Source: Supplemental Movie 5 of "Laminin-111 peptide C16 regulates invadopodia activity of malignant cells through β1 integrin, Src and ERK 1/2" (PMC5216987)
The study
The authors add C16, a peptide from the laminin γ1 chain, to cultured human tumour cells and test its effect on invadopodia (actin-rich protrusions that can digest matrix) and which receptors and signalling pathways are involved.

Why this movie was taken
It tests the ERK 1/2 pathway in HT1080 human fibrosarcoma cells. Cells express cortactin-GFP (green; cortactin is an invadopodia component) and sit on Alexa 568-labelled gelatin (red); digested gelatin appears as dark areas. All cells receive C16. Top row: methanol, the vehicle control. Bottom row: U0126, a MEK1/2 inhibitor that blocks ERK phosphorylation. Left column: overlay of both channels; right column: gelatin alone. Live confocal imaging, at least ten Z sections per time point, one time point every 15 min; printed clocks run from 0 to about 12 h. A scale bar is printed in the overlays (value hard to read, apparently 15 µm). White arrows are annotations added by the authors.

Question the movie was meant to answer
How does the gelatin under and around C16-treated cells compare over time with and without the MEK inhibitor?

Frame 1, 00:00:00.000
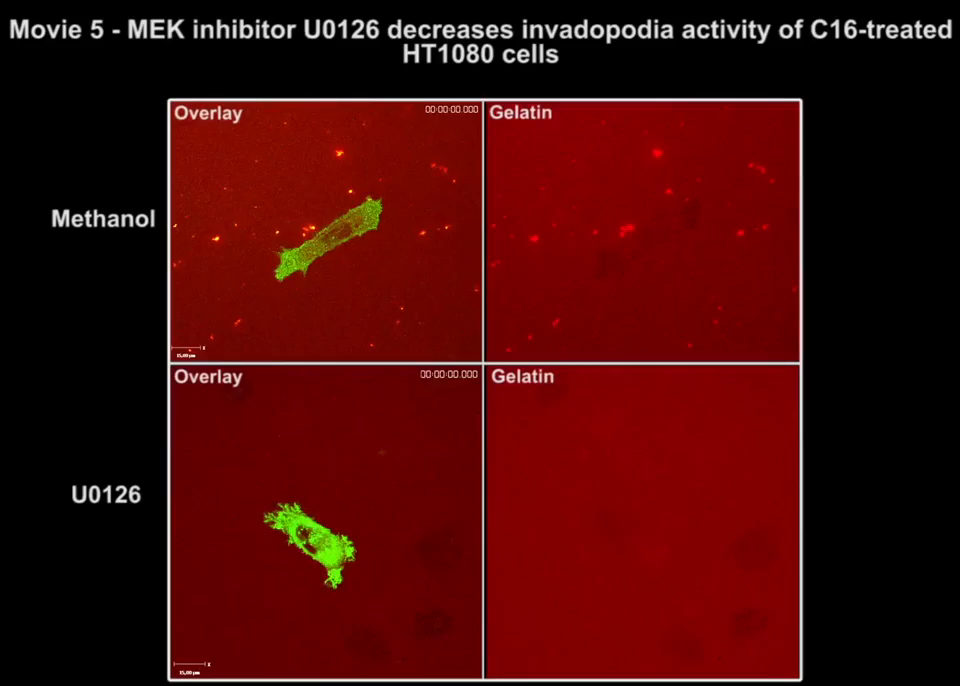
HT1080 fibrosarcoma cells digest matrix through invadopodia, actin-rich protrusions on the underside of the cell. In other work, cortactin stabilises the branched actin in their cores and helps deliver proteases such as MT1-MMP to their tips, where they cut the matrix. Here the labelled gelatin keeps a cumulative record: where it is digested, fluorescence is lost and does not return, even if the cell moves away. Both cells receive C16, which probably signals through surface receptors such as integrins. U0126 blocks MEK1/2 and so ERK phosphorylation, testing whether C16-treated cells need that pathway to degrade matrix.

At time zero both cells are attached and spread. The vehicle cell is elongated, with cortactin-GFP along its body and ruffled ends; faint dark patches in the gelatin lie beneath those ends, so some digestion may already have begun. The inhibited cell is shorter, with a cortactin-poor nuclear region and fringed protrusions at both poles. Its gelatin is nearly intact, apart from slight dimming under one pole and dim patches away from it, perhaps left by cells lacking the reporter. Its stronger GFP signal may only mean higher expression. Neither cell shows distinct cortactin dots matched to sharp holes, so later loss must be judged against this baseline.

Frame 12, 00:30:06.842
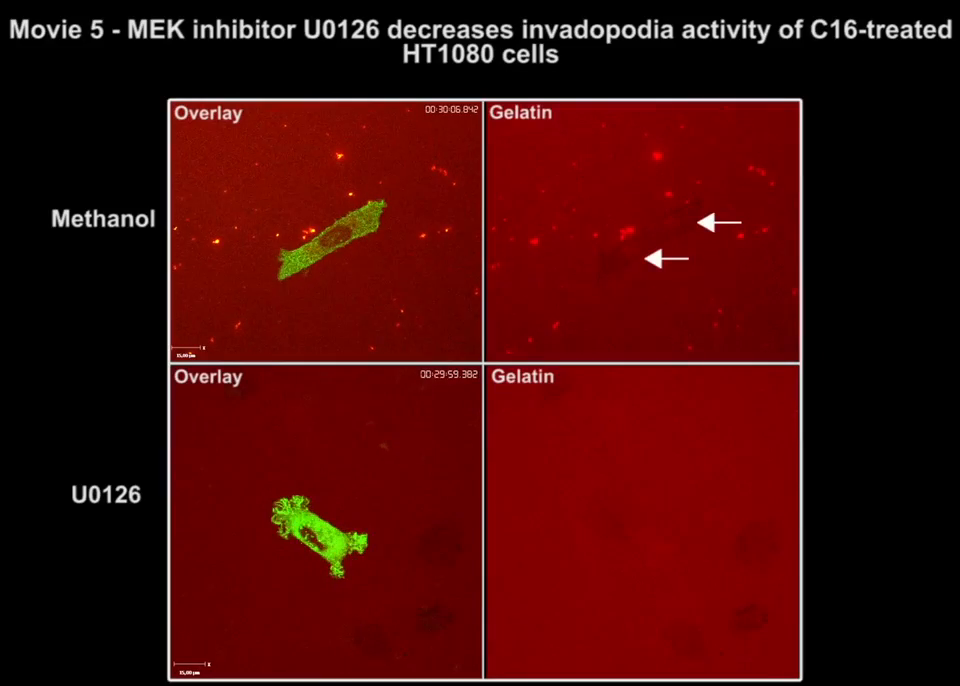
The MEK-inhibited cell is actively remodelling its edge without visibly digesting more gelatin. Within 15 min the ragged fringe at one pole begins to reorganise into rounded lobes, and by 30 min cortactin-GFP outlines curled folds there, while the opposite pole has pushed out a broader lobe. Cortactin also works with Arp2/3-branched actin in ruffles, so these folds are probably ruffling membrane rather than invadopodia. U0126 has therefore not shut down protrusion, although the movie does not show how fully ERK is blocked. The gelatin keeps only its original faint dim patches.

The vehicle cell changes less: its ends lose some spikes and taper, and it stays almost in place. The authors' arrows, present from 15 min, mark faint dark gelatin beneath or beside it, largely overlapping patches already there at time zero. Any added digestion is slight, and half an hour is too short for these faint marks to separate the treatments.

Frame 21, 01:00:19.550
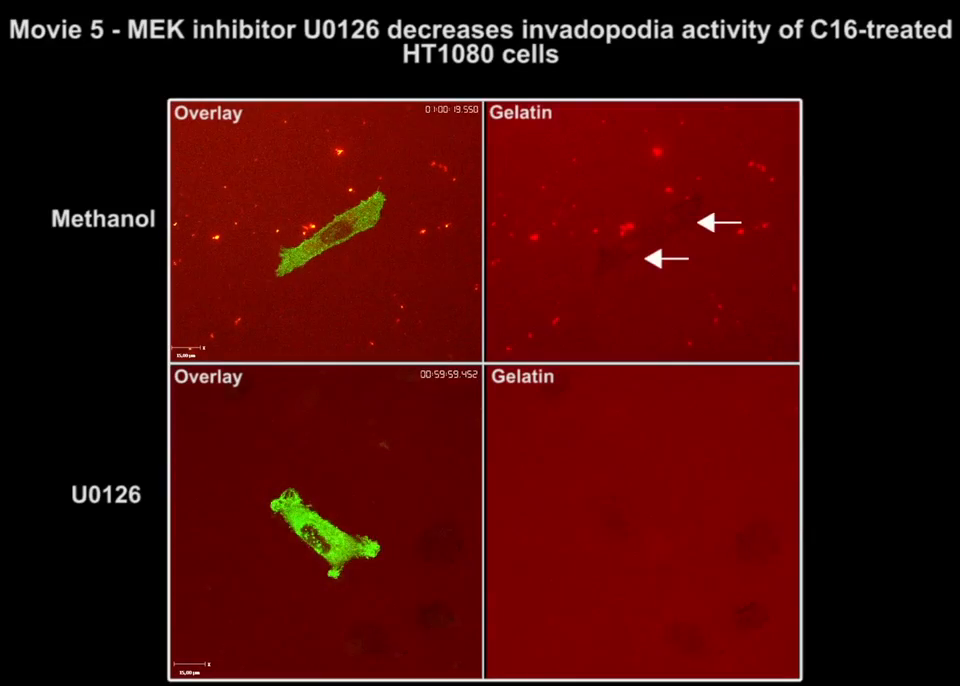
The MEK-inhibited cell is now pulling in its ruffles and lengthening, still without visibly digesting more gelatin. By 45 min the curled folds at one pole have begun to shrink, and by 1 h they are two compact knobs rich in cortactin, while the opposite pole has extended a few micrometres. Branched-actin turnover is probably shifting from broad ruffling toward a more polarised shape, so edge remodelling continues under U0126.

Cortactin-GFP dots also become clearer over the nuclear region. They could be invadopodial precursors beneath the nucleus or cortactin on vesicles above it; projected Z sections could not separate these. No new sharp holes match them, so they give no evidence of active proteolysis. A weakly labelled neighbour, or perhaps a drifting cell, appears nearby at 45 min and is gone by 1 h, leaving no obvious mark.

The vehicle cell stays in place, and its faint dark gelatin patches deepen little, if at all. The treatments still cannot be distinguished by digestion.

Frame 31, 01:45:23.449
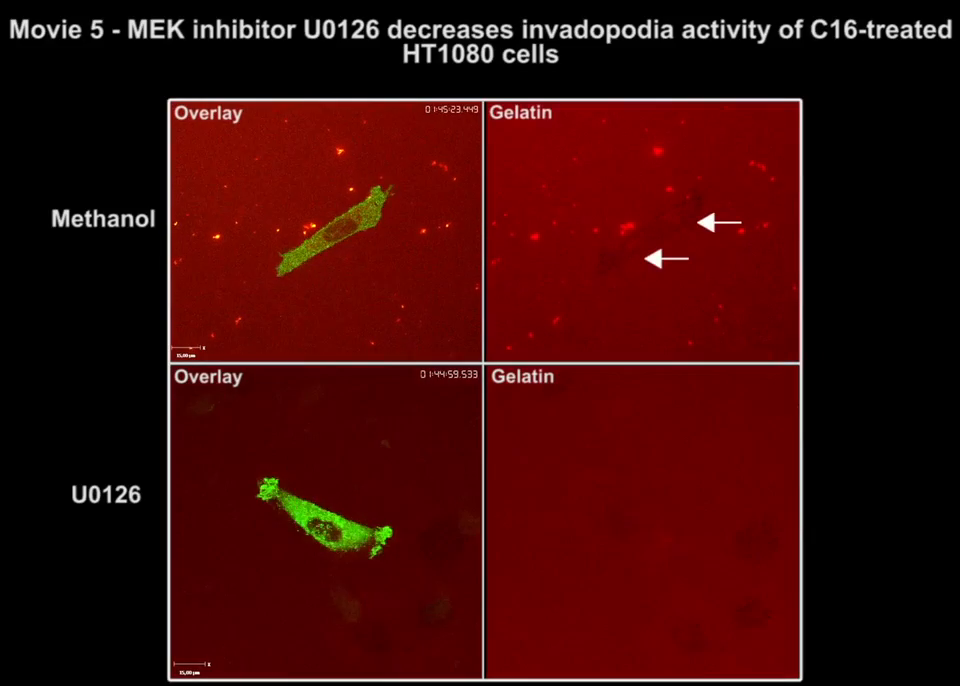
The MEK-inhibited cell is settling into a stretched, two-ended shape, still without new digestion beneath it. By 1 h 15 min it has withdrawn the small side knob, and by 1 h 45 min its body tapers toward two frilled, cortactin-rich tips. Branched actin is probably concentrated at these opposing tips, where adhesion and contraction pull the cell taut, so it lengthens by roughly 10 µm with little net travel. The dots over the nucleus blur at 1 h 30 min but are distinct again at 1 h 45 min, and they still have no matching holes, which weakens the case that they are degrading invadopodia.

From 1 h 15 min, faintly labelled bodies, probably low-expressing neighbours, appear beside or over some of the distant dim patches. This fits the idea that other cells made those marks, but does not prove it. The even dimming of the U0126 field at 1 h 45 min is probably focus or illumination, because digestion would be local.

The vehicle cell narrows slightly and extends one end by roughly 5 µm, with short spikes. The gelatin beneath it darkens only slightly, so digestion does not yet separate the treatments.

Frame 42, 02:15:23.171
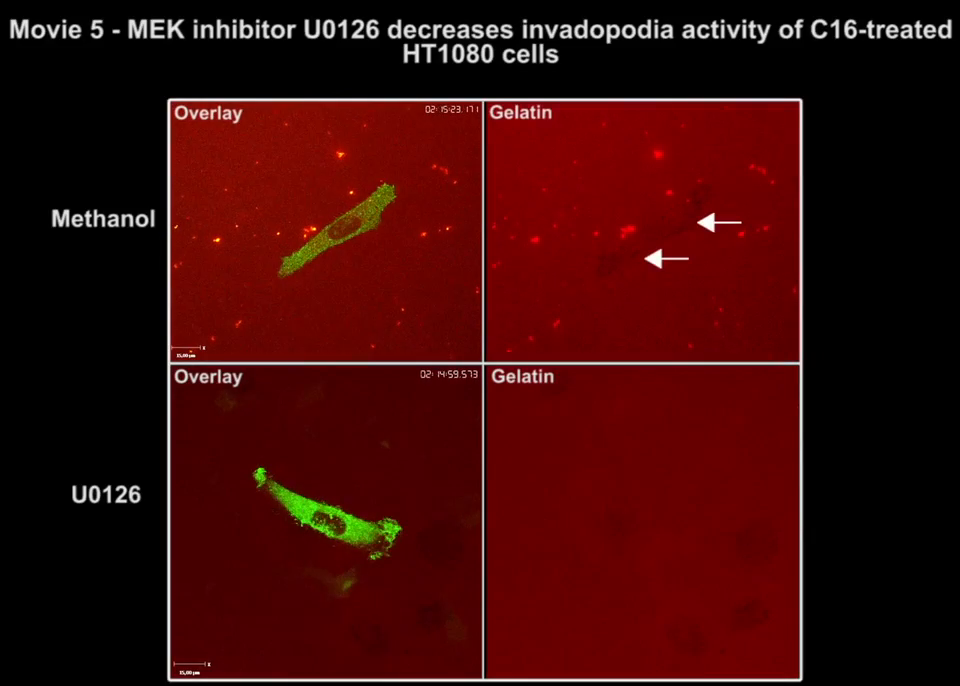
The MEK-inhibited cell is becoming asymmetric, as if one pole were turning into a front. By 2 h one pole's frill has begun to narrow, and by 2 h 15 min it is a small cortactin-rich knob on a tapered neck, while the opposite pole opens into a broad, ruffled fan. Arp2/3-driven protrusion probably now favours the fan, with the knob acting as an adherent tail. The tail has not retracted, so the cell stretches more than it travels. Cortactin dots remain over the nucleus, thinning over one half of it by 2 h 15 min, and no sharp holes match them, further evidence against active invadopodia there.

A faintly labelled neighbour crawls toward this cell and leaves no obvious dark track, so passage alone does not mark the gelatin. Another has shifted off a distant dim patch, which persists.

Under the vehicle cell, the dark areas have spread to roughly 180 µm², from about 140 µm² half an hour before, with little change in the cell's footprint. This may be the first added digestion, but they still lie beneath the cell, so some shading by the cell remains possible.

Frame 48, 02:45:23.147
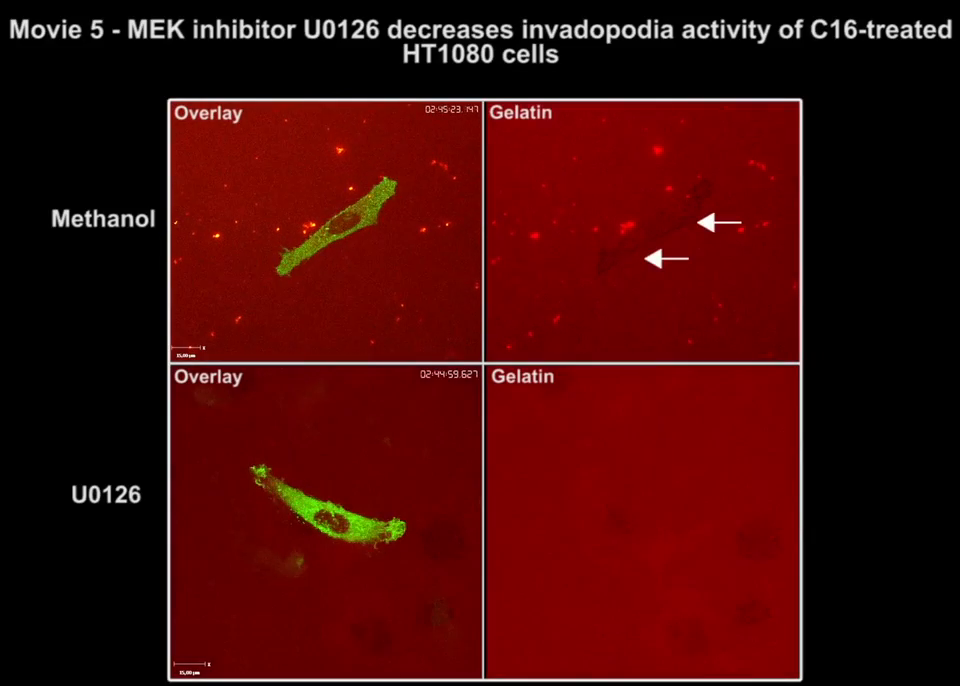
The MEK-inhibited cell does not keep a single front. By 2 h 30 min the broad fan is collapsing into a compact tip with a side fringe, and by 2 h 45 min the fringe is mostly withdrawn. At the opposite pole, the knob opens into a hooked fold and then a ragged frill that reaches slightly outward. Both poles therefore still protrude, and the front-and-tail asymmetry was brief. Branched-actin assembly is probably shifting between two competing, adherent ends, stretching the cell without committing it to a direction. U0126 leaves this switching intact, yet no new holes appear under either pole. The soft dim spot that lay under one pole at time zero has stayed in the gelatin while the cell stretched away, and most of it now lies outside the cell, so it is probably an old mark in the matrix rather than shading.

The faint neighbour moves along this cell's flank, again without leaving a clear track.

The vehicle cell stays nearly still, pushing one tip out slightly. The dark area beneath it grows to roughly 240 µm², now linking the end patches along the body, although the cell's own footprint barely changes. A fixed footprint should not shade more with time, so digestion is probably accumulating.

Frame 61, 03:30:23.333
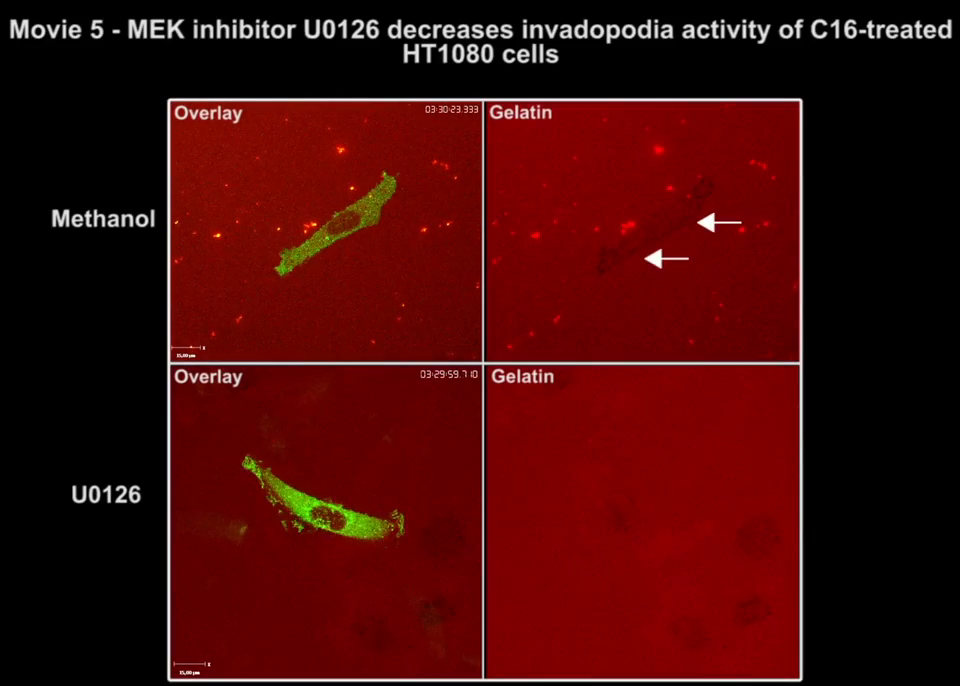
The MEK-inhibited cell has opened a third site of protrusion along its flank, while both poles keep remodelling and its nucleus hardly moves. By 3 h 15 min one pole has reshaped into an upright frill. By 3 h 30 min this is a cortactin-rich crescent set off from the body by a cortactin-poor zone, and a broken row of cortactin patches has appeared outside the convex flank within 15 min. The patches are probably the ruffled rim of a thin, weakly labelled lamella, with Arp2/3 activity escaping the two-pole pattern. Peripheral invadopodia are possible, but no matching holes have formed, and new ones might need longer to cut gelatin. Dots are again clearer over the nucleus, also without holes.

The faint neighbour crawls away, leaving no clear track, and the distant dim patches persist.

The vehicle cell stays put but its digestion is now resolving into discrete sites. Small dark spots have emerged within the patches at both ends, a few losing more than a fifth of the gelatin signal, and the dark area reaches roughly 280 µm² under a nearly unchanged footprint. Spots this local are what invadopodia-like proteolysis predicts and general shading by the cell body does not.

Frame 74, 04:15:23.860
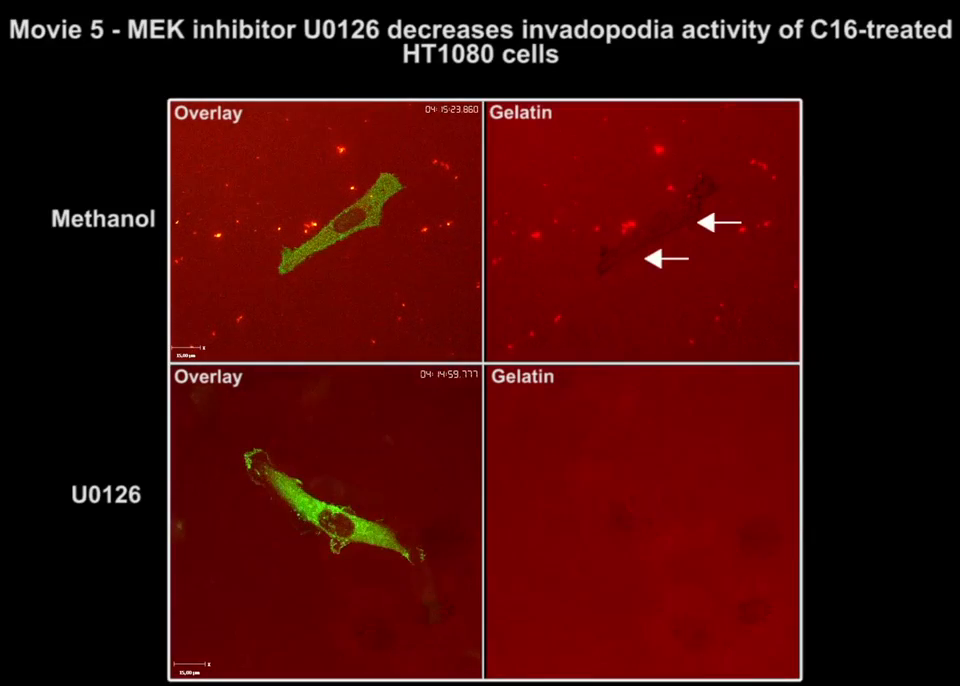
The MEK-inhibited cell has withdrawn its flank protrusion and started others, with no new digestion beneath any of them. At 3 h 45 min the outlying cortactin patches are fewer but still stand several micrometres from the body, and by 4 h most are gone without leaving holes, which favours my reading of a ruffled lamella over peripheral invadopodia. One pole then opens into a thin, cortactin-poor lamella with a cortactin-rich rim, while the opposite pole reaches outward and by 4 h 15 min narrows to a spike with a few patches beyond it. A looped fold also emerges beside the nucleus. Arp2/3-driven assembly is probably being relocated every 15-30 min, so actin remodelling and matrix digestion appear separable here.

A faint, elongated neighbour now lies between the spike and an old dim patch.

The vehicle cell broadens one end into a blunt fan while digestion continues beneath it. The dark spots at both ends deepen, and the strongly depleted area, with more than a fifth of the signal gone, roughly doubles in 45 min to about 40 µm². The cell's footprint hardly changes, so this is progressive loss of matrix rather than a growing shadow.

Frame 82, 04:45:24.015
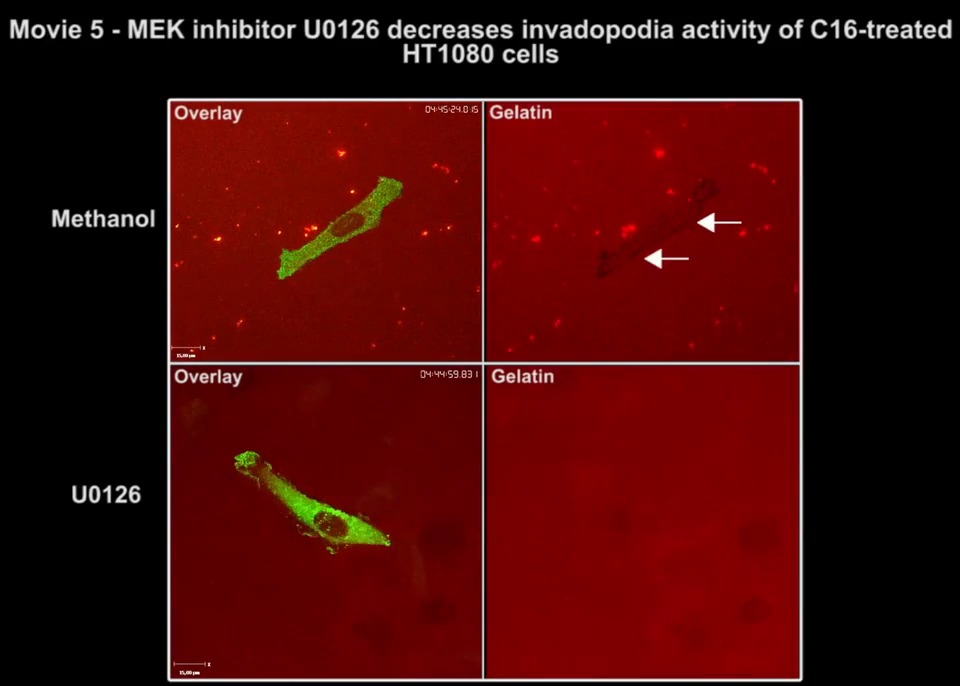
The MEK-inhibited cell releases one pole and shifts slightly toward the other, giving a direct look at gelatin it has just left. Through 4 h 30 min the spiked pole stays extended, then within 15 min it shortens by roughly 10 µm into a blunt, cortactin-tipped end. Adhesions there probably gave way under contractile tension. The opposite pole narrows to a ragged tip, then gathers into a compact, cortactin-rich curled ruffle beyond a cortactin-poor neck, and the nucleus moves a little that way. The loop beside the nucleus shrinks to a few patches, as expected of a transient ruffle.

The vacated gelatin shows no new dark area, so that pole left no detectable digestion. Dots over the nucleus persist, again without holes, and the old dim patches remain, including the soft one at the cell's flank.

The vehicle cell stays in place with slightly reshaped tips while its digestion deepens. The spots at both ends darken further, the strongly depleted area rises to roughly 75 µm², and the whole dark area reaches about 380 µm² beneath a footprint that has grown only slightly. A cell that hardly moves is therefore working the same contact sites for hours.

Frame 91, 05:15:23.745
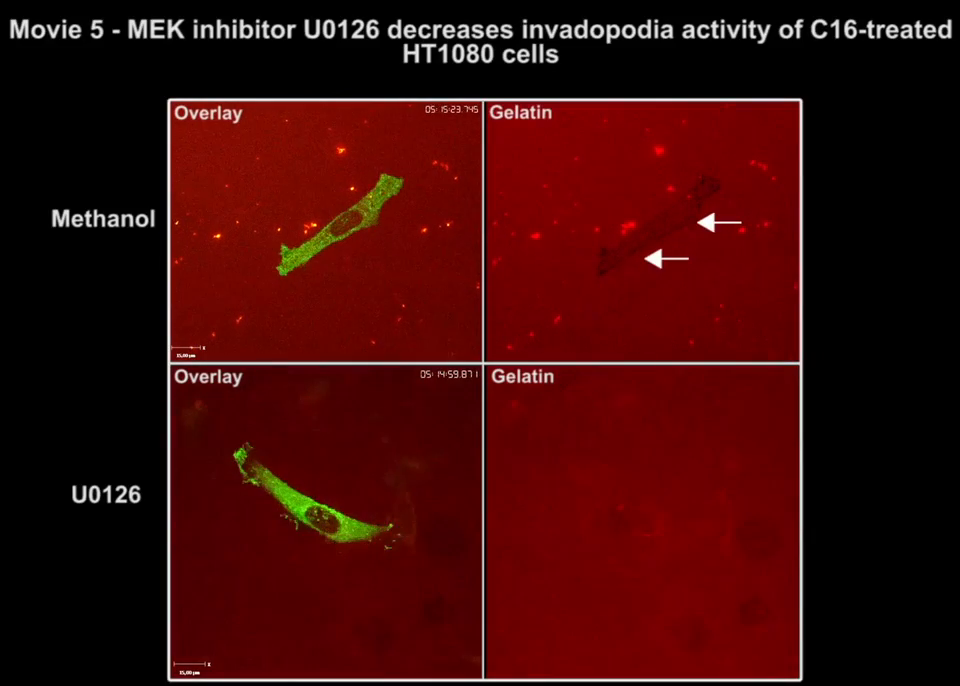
The MEK-inhibited cell is bending and re-extending the pole it had just withdrawn, so that retraction was temporary. At 5 h the pole is still blunt; by 5 h 15 min it curves outward to a fine tip with cortactin patches beyond it, near the thin edge of the faint neighbour, though contact is uncertain. The opposite curled ruffle opens into a hooked frill around a cortactin-poor zone, and the nucleus shifts slightly that way. Arp2/3-driven protrusion probably continues at both ends while contraction and adhesion set the arc.

The soft dim spot beside the nucleus is the one present under this cell since time zero. It has deepened since the first hour to about the contrast of the distant old patches, which have changed less, so weak local digestion is possible, but it forms no sharp holes. Small bright specks in the gelatin channel now stand out around it. They could be internalised gelatin; bleed-through from GFP is less likely to explain them all, because they brighten while the cell's cortactin-GFP signal falls. The field also dims, suggesting a focus or illumination change.

The vehicle cell stays put but keeps digesting. The dark area under it grows to roughly 450 µm² while its footprint shrinks slightly.

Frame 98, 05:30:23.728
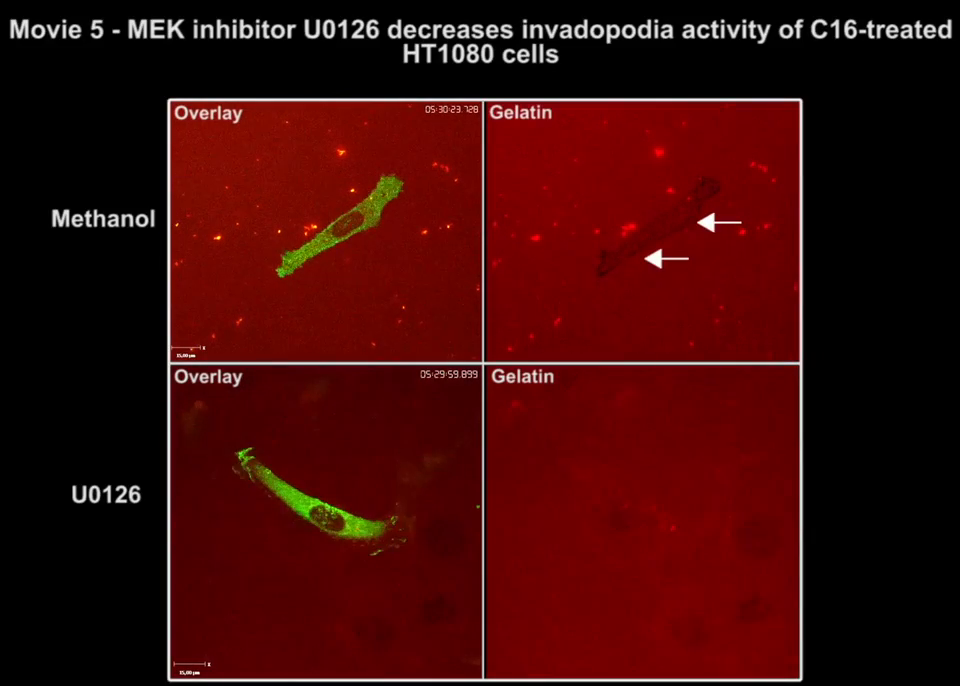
The MEK-inhibited cell turns its newly extended tip into a wider protrusive end. Within 15 min the fine tip is replaced by a blunt end, with cortactin patches arrayed several micrometres beyond it. These probably mark the ruffled rim of a thin, weakly labelled lamella built by Arp2/3, as I inferred for the earlier flank and pole patches. The opposite hooked frill collapses into jagged folds and the small flank patches largely disappear, while the nucleus shifts slightly toward the spreading end. The cell is again redistributing protrusion under U0126.

No distinct new holes accompany the rim. The soft dim spot stays beside the nucleus rather than following it, and about half of it now lies outside the cell, so it is a mark in the gelatin and not nuclear shading. Cortactin dots over the nucleus are prominent but match no sharp holes.

The vehicle cell barely moves and its end becomes less spiky. Its dark area does not grow measurably in these 15 min, but at about 450 µm² it is roughly four times that at half an hour, under nearly the same footprint. Slow, cumulative digestion explains that better than shading.

